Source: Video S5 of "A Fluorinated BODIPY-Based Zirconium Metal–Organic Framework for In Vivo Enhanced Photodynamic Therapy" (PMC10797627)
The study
The authors make nanoparticles of a zirconium metal–organic framework (MOF) built from BODIPY, a fluorescent, light-activated dye meant to generate reactive oxygen species under green LED light. Some versions are coated with PEG (69-L2@P) or with an oxygen-carrying fluorinated PEG (69-L2@F). They test them on MDA-MB-231 human triple-negative breast cancer cells and in mice.

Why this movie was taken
It is the light-treated half of a pair of live IncuCyte recordings; the other half was kept in the dark. Cells were given MOF particles and LED light. Which particle, dose and light exposure this movie shows is not stated here. Grey is the transmitted-light image of the cells; the orange-red overlay is probably BODIPY/MOF fluorescence, but the text does not say so. Single panel, 1.75 x 1.29 mm, scale bar 400 µm. The printed clock runs from 0 to 7 days; 58 frames suggest about 3 h between frames.

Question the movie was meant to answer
How do the shape, movement and number of the cells behave over 7 days after particle and light treatment?

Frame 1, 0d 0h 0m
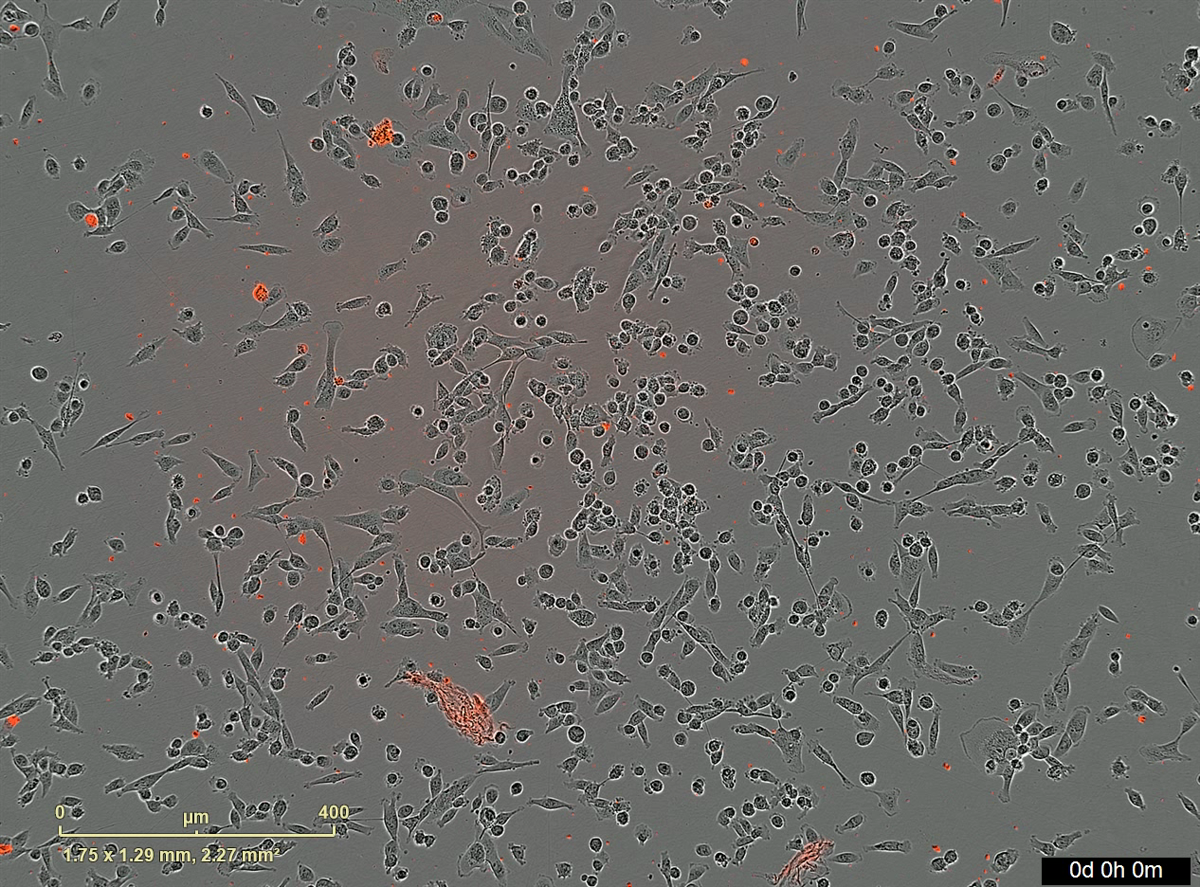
MDA-MB-231 cells are mesenchymal-like breast cancer cells that normally grip the plastic through integrin adhesions, stretch into spindles, crawl mostly as individuals and divide about every one to one and a half days. The experiment adds a light-triggered stress: excited BODIPY in the MOF should pass energy or electrons to oxygen, making reactive species that travel only a short distance before reacting. Damage therefore depends on particles sitting on or inside cells, on available oxygen and on the cells' antioxidant defences. A week of recording can separate rapid killing from delayed death, growth arrest or regrowth by survivors.

At clock zero the population is sub-confluent and mixed. Many cells are spread, with spindle or multipolar bodies and long processes, so their adhesions and cytoskeleton still work. Many others are round, single or clustered, some with knobbly, bleb-like margins. Such rounding could mean incomplete attachment, mitosis or early photodamage; there are probably too many for mitosis alone, and one frame cannot decide between the other two. A few very large, flat cells are also present. The presumed MOF signal lies in scattered specks, a few strongly loaded cells or clumps and two fibrous aggregates, so visible uptake is uneven, although dimmer internalised particles could escape detection.

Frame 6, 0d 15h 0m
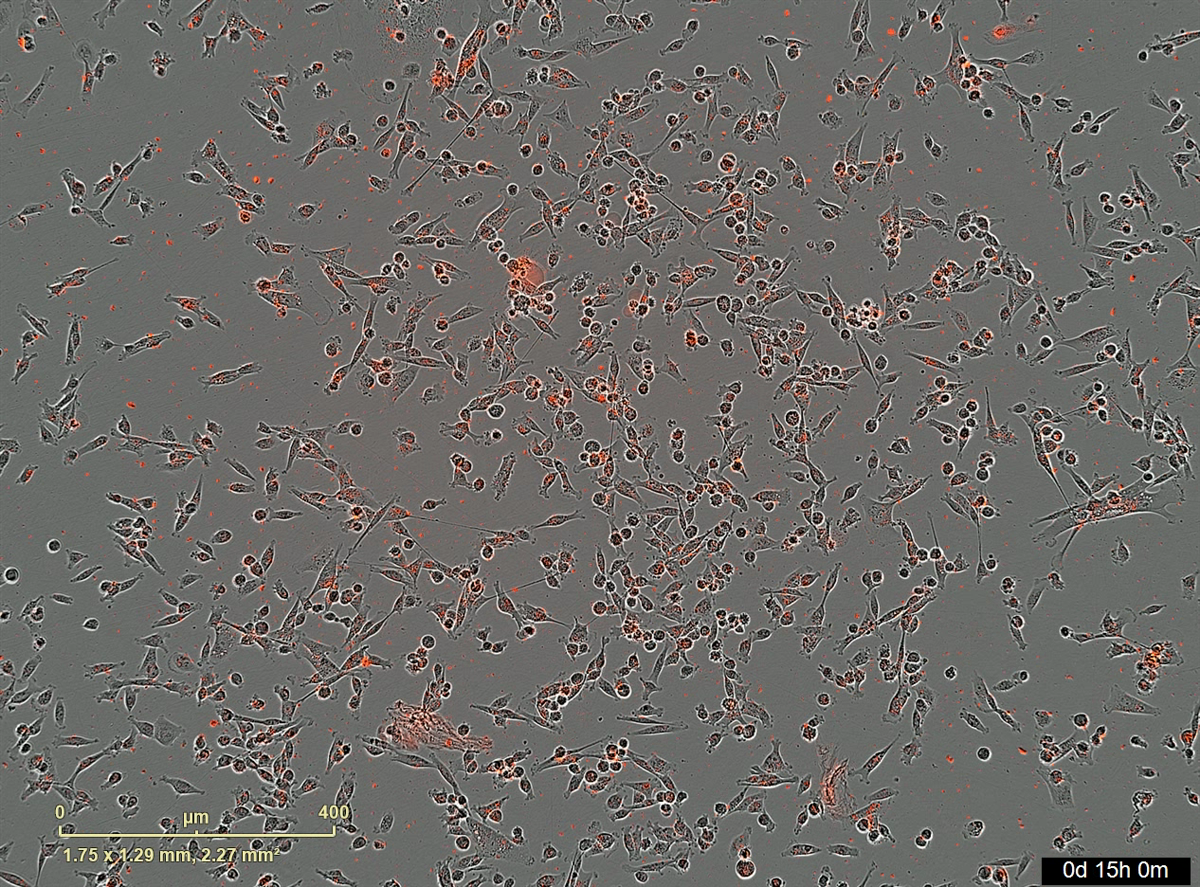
Over these 15 hours the MDA-MB-231 cells appear to load themselves with MOF. The presumed BODIPY signal, at first mostly scattered specks and a few bright clumps, becomes cell-associated by about 6 h and widespread by 9 h, now dotting the bodies of many spread and round cells. That pace and granular pattern fit settling, membrane binding and endocytosis into endosomes and lysosomes, although surface-bound particles, or dye brightening as the MOF breaks down, could contribute.

Loading has not yet caused mass death. Cells change position and shape between frames, many still spindle-shaped with long processes, so adhesion and actomyosin contractility still work. Together they cover roughly 10–15% more of the plastic than at the start, probably through spreading and some division, so the population is not shrinking. Numerous round cells persist, making slow initial attachment a less complete explanation; some may be stressed or dividing. The fibrous aggregates also shift and reshape, perhaps tugged by attached cells or moved by fluid. Any photodamage so far is therefore sublethal or delayed in most cells, but the light timing is unknown.

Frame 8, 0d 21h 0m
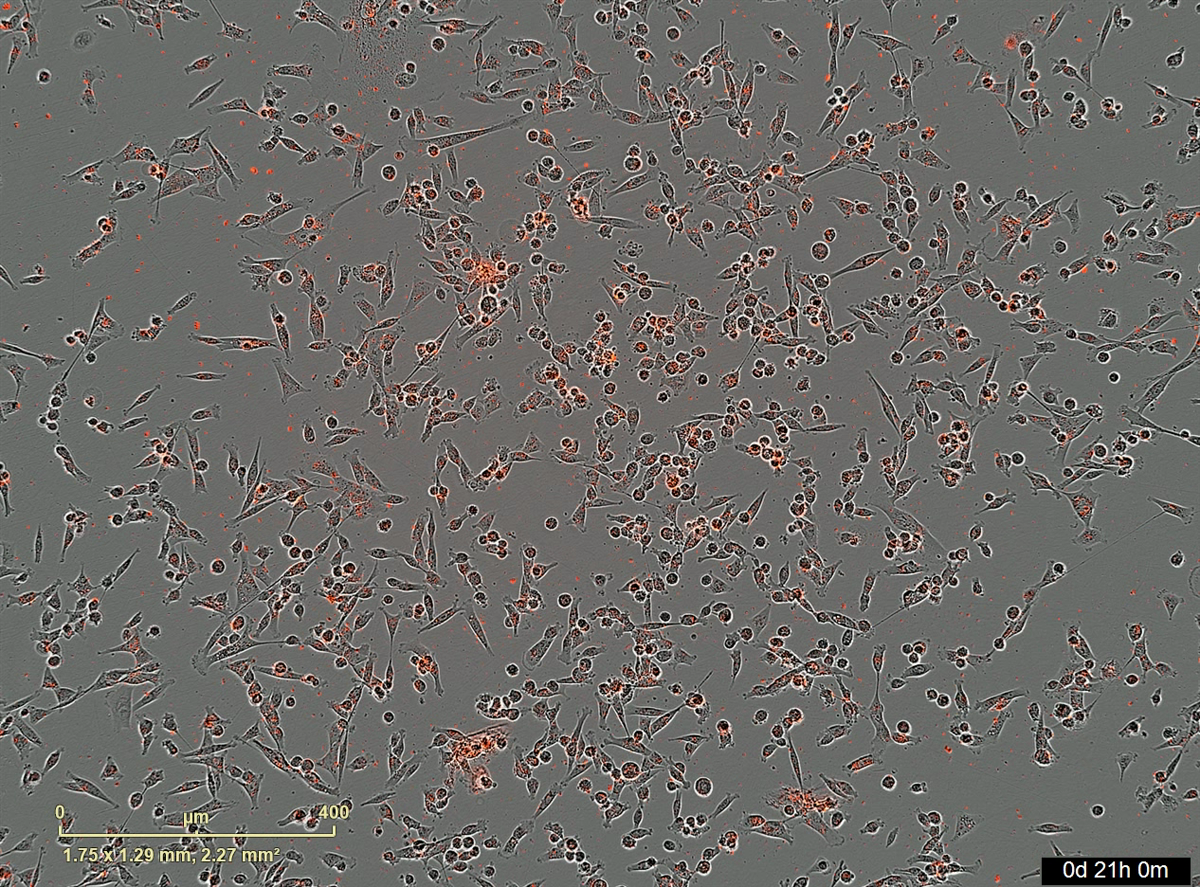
Most MDA-MB-231 cells still withstand the load of MOF they carry. Spindle and multipolar cells keep changing place and shape while their bodies are dotted with granular presumed BODIPY signal, so the particles have not stopped adhesion turnover or actomyosin-driven crawling. In the densest region, round cells form somewhat more conspicuous clusters, but density shows no clear fall or rise. Some rounding may be division; persistent stress weakening integrin adhesions is also plausible, and 3 h sampling cannot separate them cell by cell.

A few cells may be failing individually. A thin, pale balloon beside the strongly loaded central clump persists to 18 h and is no longer distinct at 21 h, while another faint one lies nearby. These resemble the swollen membrane blisters of necrotic cells, although no viability dye confirms it.

The two fibrous aggregates become more compact and their signal more concentrated, probably because attached cells pull them together, although folding or drift could contribute.

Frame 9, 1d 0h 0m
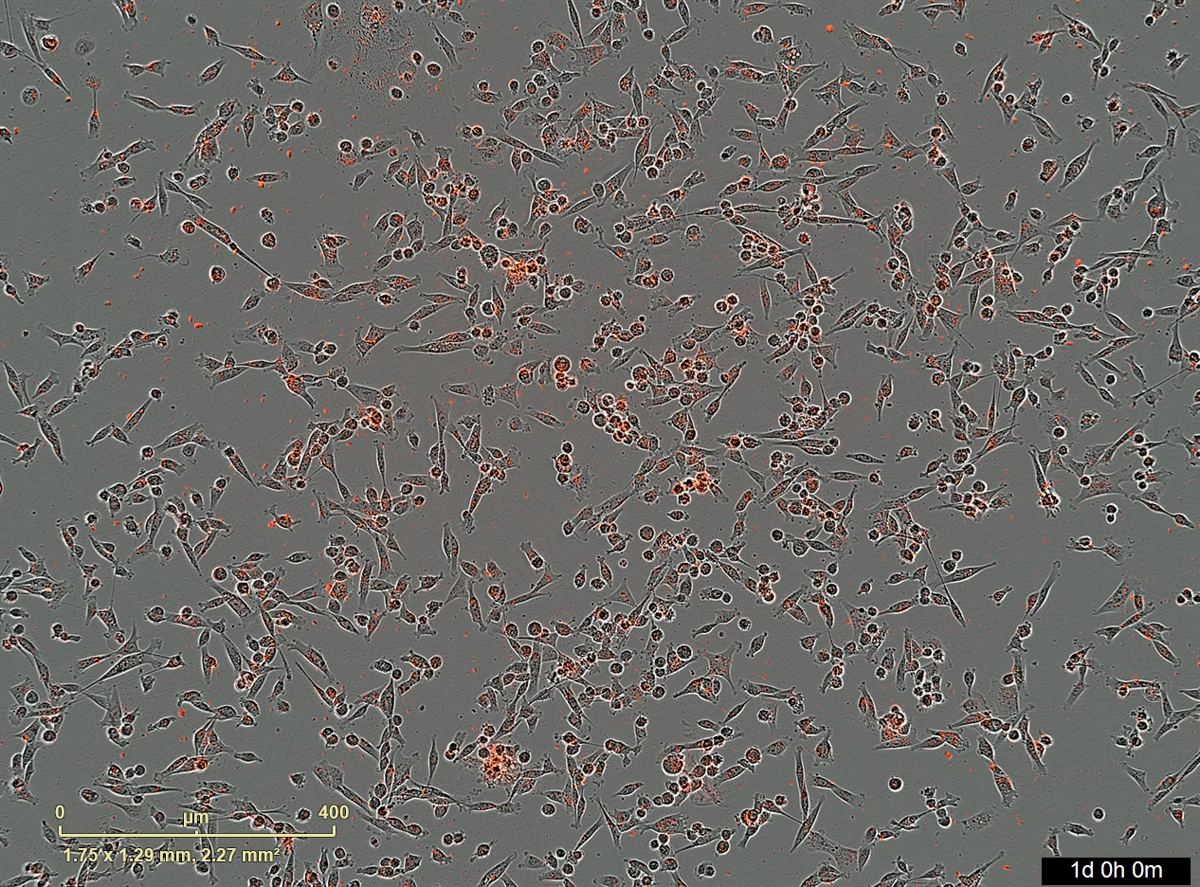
At one day, most MDA-MB-231 cells still maintain adhesion and motility despite their MOF load. The spindle cells have rearranged so much in 3 h that few can be matched between frames, while the broad flat cell at the upper edge stays nearly in place, so crawling rather than a field shift explains most of the change. On plastic, single cells of this line have been measured at about 13 ± 6 µm per hour (PMC8584475), enough to move two or three cell diameters and swap neighbours between samples.

A subset of round, granular, signal-rich cells now sits in tight groups near the centre, one holding about a dozen cells. Synchronous mitosis is unlikely there; weakly attached, probably stressed cells gathering together fits better, though loose cells could also be swept together. Their strong signal may partly reflect a thicker, rounded body, so it does not prove greater uptake.

Density changes little in these 3 h, with no mass detachment. Compared with time zero, though, the cells cover about a quarter more of the plastic, so spreading and probably division have outpaced loss during loading. One fibrous aggregate remains compact; the other cannot be followed confidently.

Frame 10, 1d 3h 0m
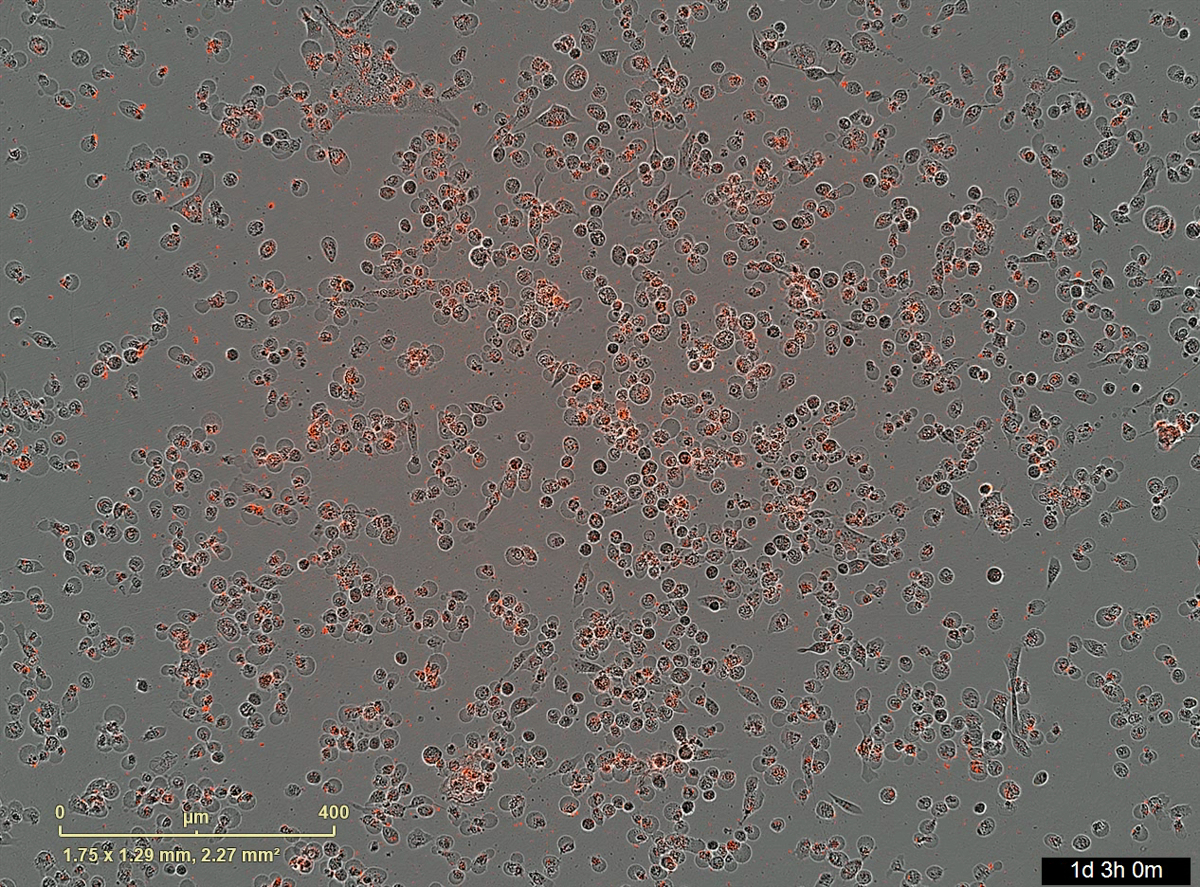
Between 24 and 27 h the MDA-MB-231 population collapses almost in unison. Most spindle cells lose their processes and round up, and many carry a smooth, pale balloon beside a dark granular body. The balloon is probably plasma membrane lifted off a failing actin cortex as ions and water enter. Such swelling fits lytic death (necrosis, pyroptosis or ferroptosis) better than classical apoptosis, which usually shrinks and fragments cells, but no death marker separates these. Presumed MOF signal stays granular in the bodies and largely out of the balloons, yet a diffuse glow also rises in the cell-free space of the central field. Dye or particles released from leaking cells could explain that, although a change of medium or plate position could too.

Such synchrony suggests that the light was given around 24 h, with reactive oxygen attacking membranes and lysosomes; the first day was then probably dark loading. The study's own ROS assay likewise lit cells after 24 h with particles, and cells in the paired dark recording stay spread at 27 h. Density has not fallen, so dying cells have not yet washed away. A few spindles remain, and the giant flat cell stays attached but is already granular, its margins concave as if retracting.

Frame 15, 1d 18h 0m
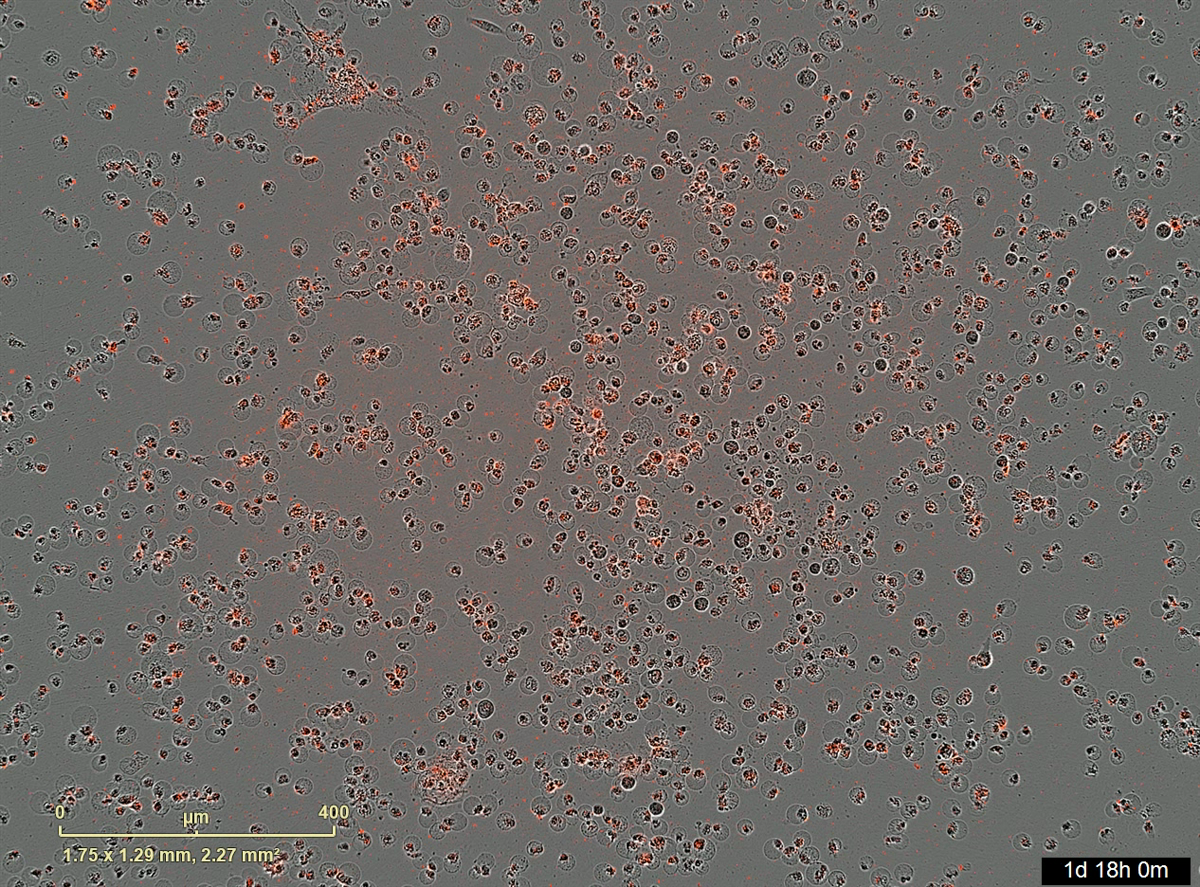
Most MDA-MB-231 cells are now completing the death that began by 27 h, and the stragglers follow more slowly. Spindles that outlasted the first wave become scarce over the next 6–12 h, and the dark, sharply rimmed round cells, whose membranes may still be intact, dwindle to roughly a third by 39–42 h as many turn granular. Of a spindle pair at the lower right, one cell rounds into a granular body at 39–42 h; the other still crawls, then contracts at 42 h to a rounded body with a thread. Uneven MOF load, local oxygen or antioxidant capacity could explain this spread, as could lipid peroxidation continuing after the light.

The dying bodies shrink into small, dark, coarse granules while their balloons become wider and fainter. Probably the plasma membrane has become leaky, so cytosol escapes and the blister loses contrast, leaving condensed nuclei and organelles. The presumed MOF signal stays with these remnants.

The giant flat cell also fails, contracting into a granular, ragged mass with thin retraction strands. Clusters hold their positions, so crawling has stopped in nearly all cells, but corpses remain on the plastic and object density understates the killing. A few elongated cells remain, with viability unproven, and no regrowth is visible.

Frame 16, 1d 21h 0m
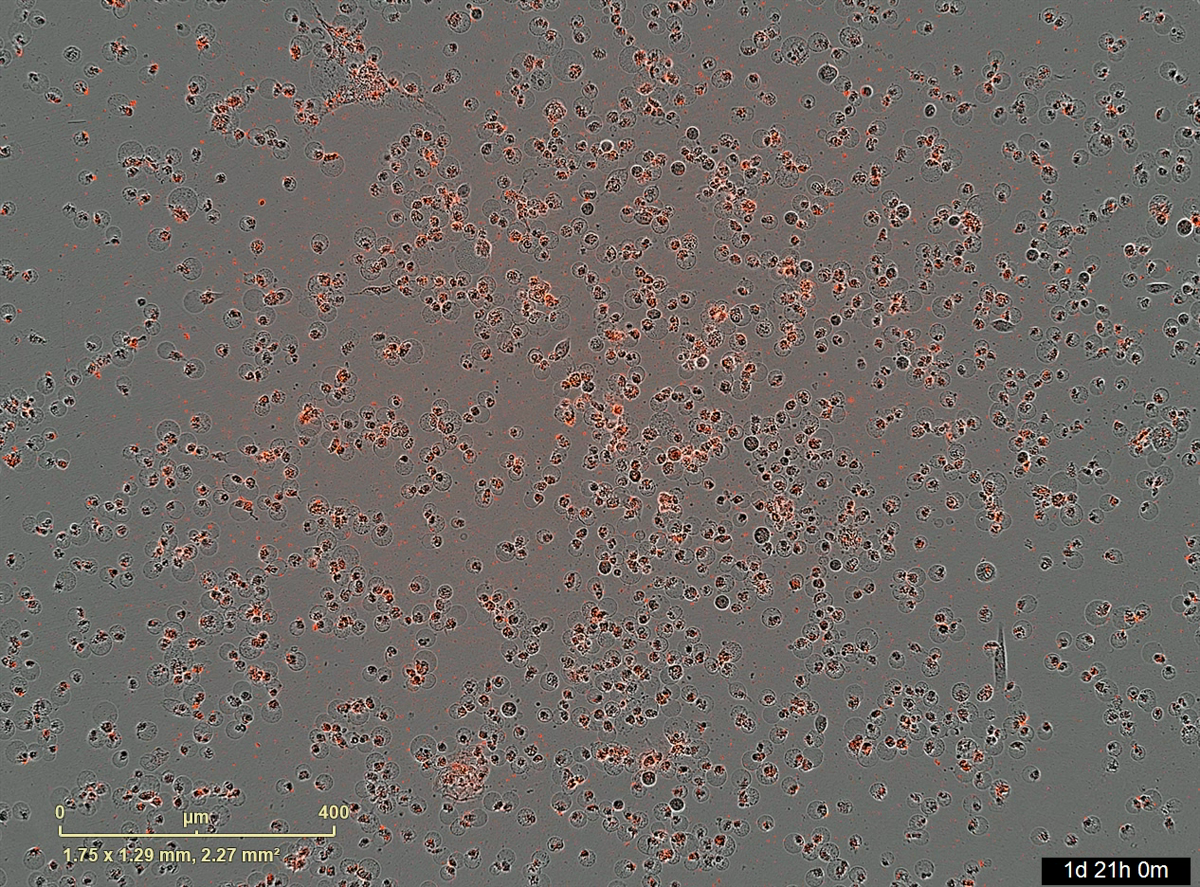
At least one MDA-MB-231 cell still has a working cytoskeleton amid the corpses. At the lower right, the dark, rounded body with a short thread at 42 h gives way in the same place by 45 h to a slender spindle about 100 µm long. Elongating like this takes adhesion and active actin and microtubules, so a leaky corpse is an unlikely explanation. The cell was probably the surviving member of the pair I described there, rounded temporarily under stress or for division; no clear daughter appears.

Nearly all other bodies keep their balloons, granular remnants and mutual arrangement; the shared displacement is a field shift, not crawling. Death is largely complete but not finished: near the centre, a round cell that was dark and sharply rimmed at 39 h, with a coarser interior by 42 h, has become a pale-haloed body with coarse granules by 45 h, as if its membrane failed late. MOF signal remains with the remnants. A few small spindles persist, but one or several survivors do not yet amount to regrowth. Lower MOF load or stronger antioxidant defences could have spared them.

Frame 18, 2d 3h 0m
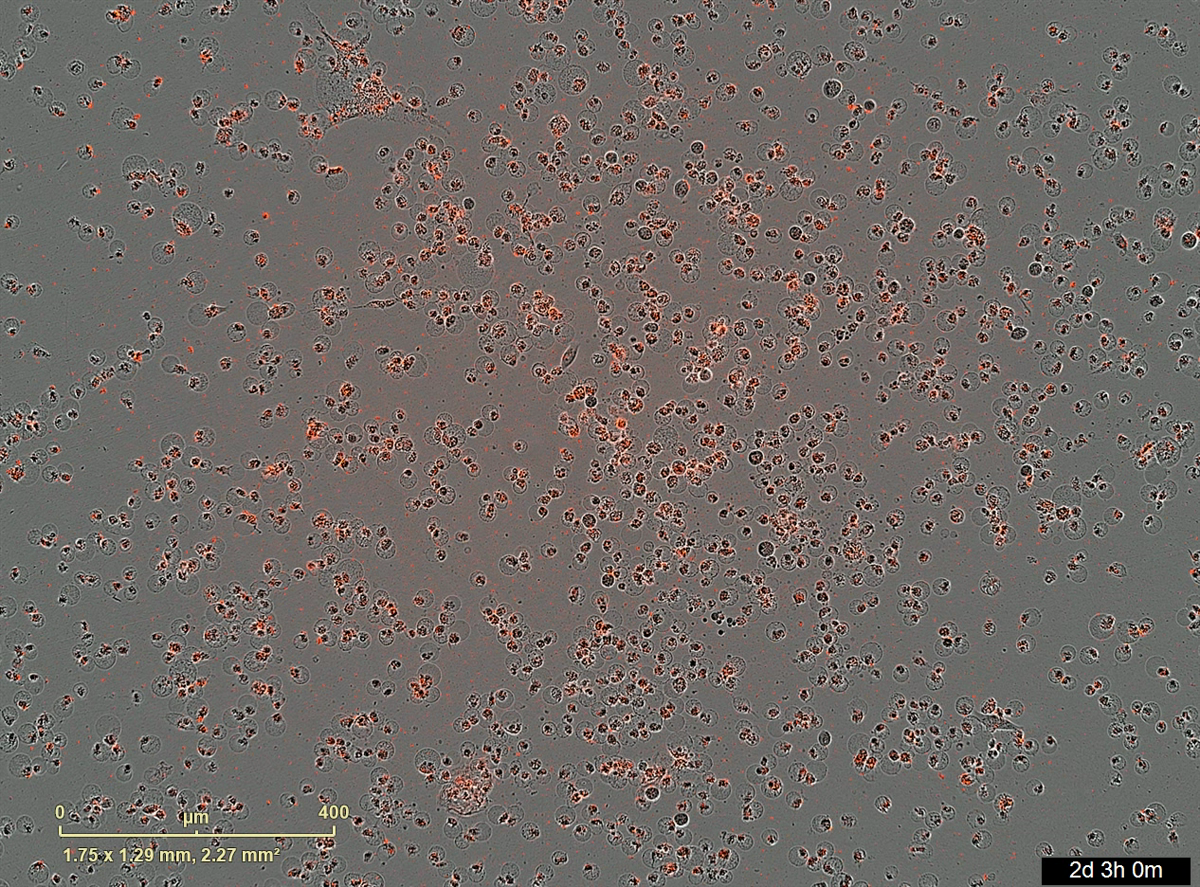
A few MDA-MB-231 cells have kept motility, not just shape, while nearly everything around them stays dead. The lower-right spindle trails a long, thin process at 48 h, then by 51 h lies among the neighbouring corpses, turned almost sideways. Measured against those corpses, it has moved about 70 µm in 6 h, roughly 12 µm per hour and close to untreated cells of this line on plastic (PMC8584475). Moving and turning on its own requires ATP, integrin turnover and actomyosin traction, which strengthens my reading that it is alive. The trailing process suggests that its rear released late.

A second candidate near the centre barely travels, but stretches from a short, plump form into a slimmer spindle, probably re-spreading after sublethal damage.

Most other bodies keep their balloons, MOF-bearing granules and mutual arrangement. Death has slowed rather than stopped: a large round cell above the migrant, already coarsening at 45 h, loses its dark content and bright rim by 51 h and becomes a pale body with coarse granules, as expected of late membrane failure. The few candidates have not visibly multiplied; slow repair or a stress-induced cell-cycle arrest could explain that, but 6 h is too short to judge proliferation.

